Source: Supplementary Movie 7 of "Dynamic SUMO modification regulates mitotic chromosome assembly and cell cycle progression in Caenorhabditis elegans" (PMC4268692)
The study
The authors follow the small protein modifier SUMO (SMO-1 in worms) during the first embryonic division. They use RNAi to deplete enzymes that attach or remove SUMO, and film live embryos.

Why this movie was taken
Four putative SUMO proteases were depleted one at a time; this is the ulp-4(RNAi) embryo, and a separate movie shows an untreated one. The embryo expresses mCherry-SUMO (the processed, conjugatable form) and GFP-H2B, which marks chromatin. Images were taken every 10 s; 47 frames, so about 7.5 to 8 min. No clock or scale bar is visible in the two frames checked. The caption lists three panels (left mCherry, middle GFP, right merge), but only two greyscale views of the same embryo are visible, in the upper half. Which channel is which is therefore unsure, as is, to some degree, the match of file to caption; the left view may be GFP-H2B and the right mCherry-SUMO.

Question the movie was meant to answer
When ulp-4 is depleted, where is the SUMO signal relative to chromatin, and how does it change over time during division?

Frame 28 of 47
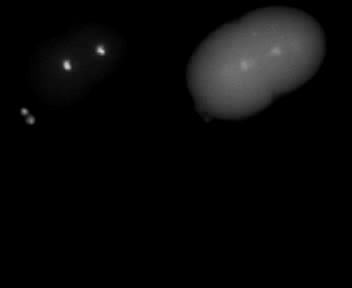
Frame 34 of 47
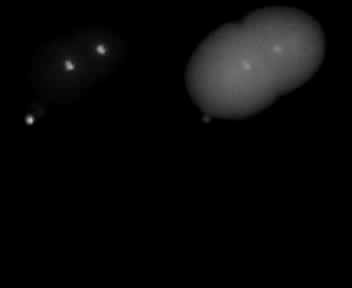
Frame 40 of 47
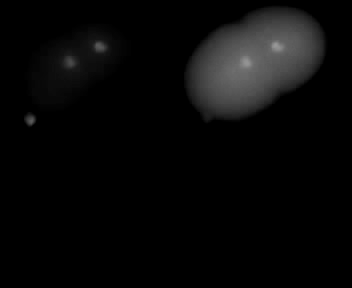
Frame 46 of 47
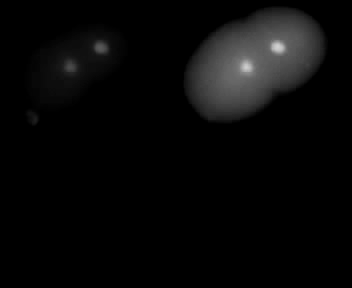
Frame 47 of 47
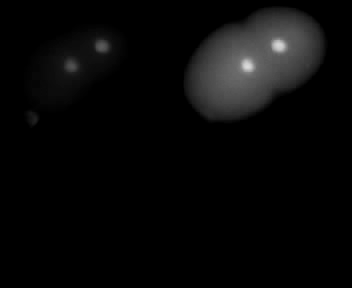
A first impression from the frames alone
Chromatin starts to loosen before SUMO returns, and nuclear SUMO refilling is late. Frames: GFP-H2B dims and loses its compact shape from about frames 34-36, while SUMO rises clearly only from about frames 39-41 and strongly by frames 44-47. The notes give roughly 200-230 s after separation, against about 100 s in the paper's untreated embryos, although the furrow comes close to the usual time. Inference: cytokinesis and nuclear rebuilding may be uncoupled. Persistent SUMO on chromatin could delay envelope sealing, pore assembly or import rather than slow mitotic exit as a whole. A sick embryo or low temperature is possible, but should delay the furrow too.

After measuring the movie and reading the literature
SUMO refills nuclei late after ulp-4 loss
In the one filmed worm embryo lacking the SUMO-removing enzyme ULP-4, SUMO returned to both daughter nuclei about 100 s later than in two untreated embryos while the furrow started nearly on time, which fits the delayed exit from mitosis that the paper already reports.

When a worm embryo finishes its first division, two packets of chromosomes loosen, gain an envelope and fill with nuclear proteins, SUMO among them. The first reader saw, in an embryo depleted of the SUMO protease ULP-4, chromatin loosening before SUMO returned, and SUMO returning late.

The tests that would settle the cause cannot be run: there is no second SUMO/H2B ulp-4 embryo, no envelope or import marker and no temperature-matched control. What follows is timing in one embryo, two of two nuclei, against two untreated embryos.

The observation holds in the pixels. With first separation as zero, H2B starts to loosen at 140 s by peak and 157 s by area. SUMO rises from about 205 s and regains its metaphase level between 240 and 250 s. In two of two untreated embryos SUMO rises at about 90-103 s and regains that level between 110 and 120 s; H2B peak falls from 100-120 s. Furrowing starts at 70-80 s in the depleted embryo, against 50-60 and about 70-110 s. SUMO is thus about 100 s late, H2B 20-72 s late by measure used, and furrow onset little changed.

Several measurements speak against the stronger reading. Depleted chromosomes keep more SUMO, which can hide early refilling; correction moves onset to about 195 s, perhaps 180 s. H2B area also leads SUMO by about 10 s in one untreated embryo and about 30 s in the ubc-9(RNAi) embryo, and H2B is clipped in the other control. So H2B-first is not peculiar to ulp-4; only a longer lag remains.

The paper already reports the core. Depletion doubles the time from anaphase onset to decondensation, about 250 against 120 s (Fig 1f), retains SUMO on anaphase chromatin (Fig 4b) and leaves cytokinesis without apparent defect (Fig S8). Its decondensation delay is as large as the SUMO delay here, which counts against SUMO being specially late. It attributes the delay to Aurora B held on chromatin. Its SUMO curve stops at 50 s, and I found no refilling time.

A late envelope or import step is plausible but untested, and SUMO is a poor import reporter when its own protease is removed. Delayed import after division is known for Ndc1 loss, and cdc-45 loss separates import from decondensation the other way. What is left as new is a SUMO return time in one embryo. Filming GFP:NLS with H2B in several ulp-4(RNAi) and control embryos at one temperature would decide: late NLS supports an import delay; normal NLS with late SUMO points to the SUMO pool.

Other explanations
1. Less free SUMO, held in conjugates or chains (about 30% as a main or contributing cause). For: depletion raises SUMO conjugates (text) and ULP-4 cuts chains in vitro (Fig 4d). Against: cytoplasmic mCherry-SUMO stays plentiful. Not excluded, as SUMO is both target and reporter.
2. Leftover chromatin SUMO masks early refilling (real, partial). Plateau excess is about 0.5 of metaphase in ulp-4 against about 0.3 in controls. Correction moves onset from about 205 to 195 s, perhaps 180 s.
3. Whole exit slowed in proportion, or a cool or sick embryo (about 20%). For: one embryo, controls from other sessions, Fig 1f delay as large as the SUMO delay. Against: furrow onset is within 0-20 s of controls.
4. Focus or display artefact (about 5%). For: polar body dims as H2B dims. Against: area grows steadily in both nuclei while SUMO brightens.
5. The order is ordinary: H2B area also leads SUMO in s7 and in ubc-9(RNAi), and s3 H2B is clipped, which makes SUMO look first there. This is a strong objection to a reversed order; only the longer lag remains.

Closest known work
Nearest: PMC4268692 (source; opened in passages): same delayed exit and no apparent cytokinesis defect; new here is only the SUMO return time in one embryo. PMC9296133 (opened in passages): in one-cell C. elegans division the envelope forms about 100 s after anaphase onset with furrow ingression, and GFP:NLS appears about 40 s after furrow initiation; loss of Ndc1 delays import in post-mitotic nuclei. Differs in gene and uses a true import reporter. PMC4521082 (opened in passages): cdc-45 depletion lets nuclei import while chromatin stays condensed, an uncoupling in the opposite sense. PMC3480639 and PMC8445599 (Repo-Man; abstracts only): chromosome, SUMO and lamina changes in mitotic exit. PMC9700662 (correction, opened): unrelated. Searches found no report on ulp-4, SENP6 or SENP7 and nuclear import timing.

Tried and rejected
Minimum-width furrow measure too noisy; replaced by hull concavity. Furrow in s4 not used, as its outline baseline is raised, with a neighbouring embryo in view. Absolute SUMO levels not compared, as displays are scaled differently. s13 and s14 not used for timing: cropped, s14 ends early, and s13 decondenses so late in frames that its stated 10 s interval is doubtful. s3 area fit hit its limit in one window. A reversal of order specific to ulp-4 is rejected, as s7 and ubc-9 area fits also put H2B first.

